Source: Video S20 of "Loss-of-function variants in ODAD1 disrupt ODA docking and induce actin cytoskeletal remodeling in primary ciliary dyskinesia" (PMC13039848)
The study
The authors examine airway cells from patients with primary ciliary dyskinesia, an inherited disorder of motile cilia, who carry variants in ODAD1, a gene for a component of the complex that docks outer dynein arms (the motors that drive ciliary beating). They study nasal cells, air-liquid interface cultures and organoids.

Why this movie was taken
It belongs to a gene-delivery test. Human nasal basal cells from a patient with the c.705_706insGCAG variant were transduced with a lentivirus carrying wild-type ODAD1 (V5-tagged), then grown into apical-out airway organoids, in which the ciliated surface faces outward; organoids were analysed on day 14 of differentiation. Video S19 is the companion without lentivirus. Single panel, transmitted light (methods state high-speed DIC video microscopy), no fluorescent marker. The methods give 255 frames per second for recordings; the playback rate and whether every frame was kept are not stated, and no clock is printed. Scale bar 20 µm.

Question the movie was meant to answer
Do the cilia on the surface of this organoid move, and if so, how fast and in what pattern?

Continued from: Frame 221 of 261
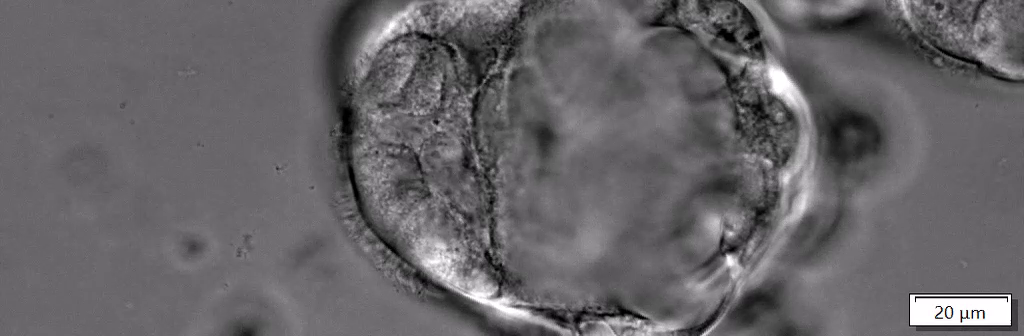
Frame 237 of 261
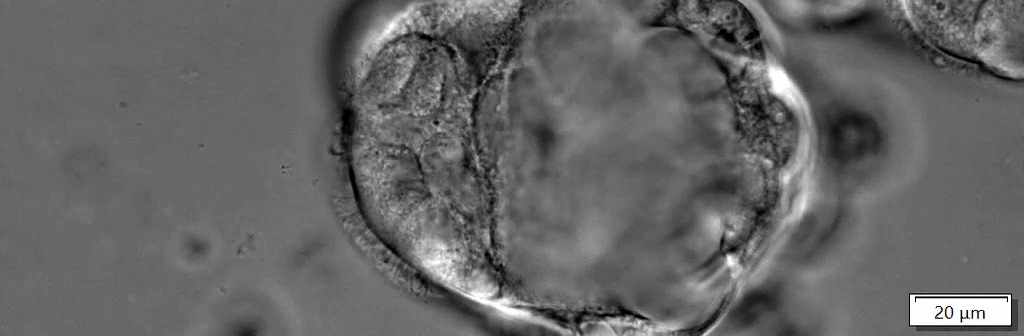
The second ciliated group, farther up the flank, now gives its clearest view of bending. Its cilia push out a rounded fringe, almost disappear against the still apical membrane, and push out again about every four frames. By the end they form a dark, strongly curved hook reaching roughly 3 µm into the medium. A bend that tight is better explained by dyneins sliding some doublets more than others than by passive rocking in a neighbour's flow. It may be a bundle of cilia in mid-stroke, but one view cannot say which stroke. Just above, a few fine shafts sharpen and change angle, so a further small group is probably motile too.

At the upper end of the main patch, shafts go from parallel to slanted, blur, and re-emerge about every four frames, whereas mid-patch still takes about six.

The dark particle moves about 0.7 µm toward the organoid and two smaller bodies near the flank about 1.2–1.4 µm inward or along it, while the clump barely follows. Weak inward flow at some depths is possible, but cilia-driven transport remains unproven.

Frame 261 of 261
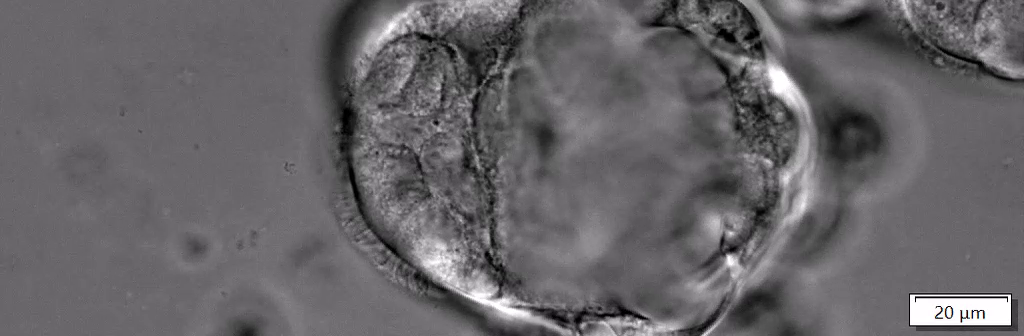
The cilia beat to the end of the recording, and the second group now shows its cycle directly. The curved hook gives way to a straighter bundle standing out nearer the top of the group, then forms again in almost the same place four frames later, and once more, fainter, four frames after that. One group of cilia therefore sweeps out and back along the same path, a true repeated stroke. Later the hook dissolves into a rounded fringe that still swells and flattens, so the group keeps beating while its outline varies.

At the upper end of the main patch, the shafts return to parallel about every four frames, while the lower tuft still takes about six.

Suspended bodies move separately: one distant speck drifts nearly 2 µm along the flank, the small cluster about 1 µm inward, while the dark particle hardly moves. This stretch alone does not show directed transport.

These cilia beat actively and persistently, in groups of unequal rate, without demonstrated metachrony or a rate in hertz. Crediting delivered ODAD1 requires the untreated companion and evidence of restored outer arms.

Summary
The organoid is an airway epithelium turned apical-out, so its multiciliated cells beat directly into the medium. Their cilia bend when axonemal dyneins slide neighbouring doublets; ODAD1 helps anchor the outer-arm dyneins, which normally supply much of that power.

At frame 1, the main patch covers about 30 µm of the lower flank. By frame 4 its cilia have changed posture over a still apical membrane, and they keep beating to frame 261 without visible fatigue. The border has no single rhythm. The upper end of the patch repeats mainly every 3.8 frames, with a weaker rhythm near 5; mid-patch takes about 6–7 and the lower tuft 6–8. A second group farther up repeats every 3.6–4.1 frames, and its curved hook forms at frame 237, again at 241 and faintly at 245. Unequal rates explain why the ends shift between matching and opposite postures.

Across the movie, the dark particle, the clump and the small cluster of specks near the flank move roughly 3.5, 5 and 7–8 µm toward the organoid. A smaller speck travels about 11 µm inward and up along the ciliated flank.

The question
Mostly answered. The cilia clearly move, persistently and in several groups. In the companion without lentivirus (S19), a dense ciliary fringe stays almost still: its frame-scale flicker is scarcely above that of the cell bodies and about a quarter of that seen here, despite stronger contrast. Only a faint periodic trace appears on part of it. Beating here and near-stillness there fit a rescue, but one organoid each cannot prove it; replicates and evidence of restored outer arms are needed.

The rate in hertz is unresolved. At 255 frames per second, periods of 4 to 8 frames would be about 32–64 Hz, whereas healthy nasal spheroids beat near 9 Hz and patient spheroids near 2.4 Hz (PMC5364668). Frames were therefore probably dropped, and the apparent rates may be undersampled. The pattern is repeated swinging by groups at unequal apparent rates; no travelling wave, stroke direction or single-cilium waveform could be followed.

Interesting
1. Several bodies near the organoid drift inward, the closest moving farthest, while some distant specks move along the flank the other way or away from it, and out-of-focus objects stay put (frames 1, 108, 261). Ciliary pumping could set up such a circulation; convection or diffusion is possible. Confidence is low to moderate. Tracking beads before and after cilia are stopped with a dynein inhibitor would test it.

2. Neighbouring groups within about 30 µm differ in apparent beat rate by up to twofold. Speculatively, transduced cells may carry different ODAD1 levels and so different numbers of docked outer arms; cell-to-cell differences in ATP, calcium or maturity could also do it, and undersampling could distort the ratio. Confidence is high that the rhythms differ and low for any cause. Full-rate imaging, followed by V5 and DNAH5 staining of the same cells, could separate these.

3. Resolved cilia lie along the thick-walled flank, while the thin opposite wall shows none in focus. Differentiation may be uneven, with stretched cells less likely to become multiciliated. Confidence is low from one focal plane. Whole-organoid stacks stained for acetylated tubulin and FOXJ1, with wall thickness measured, would test it.

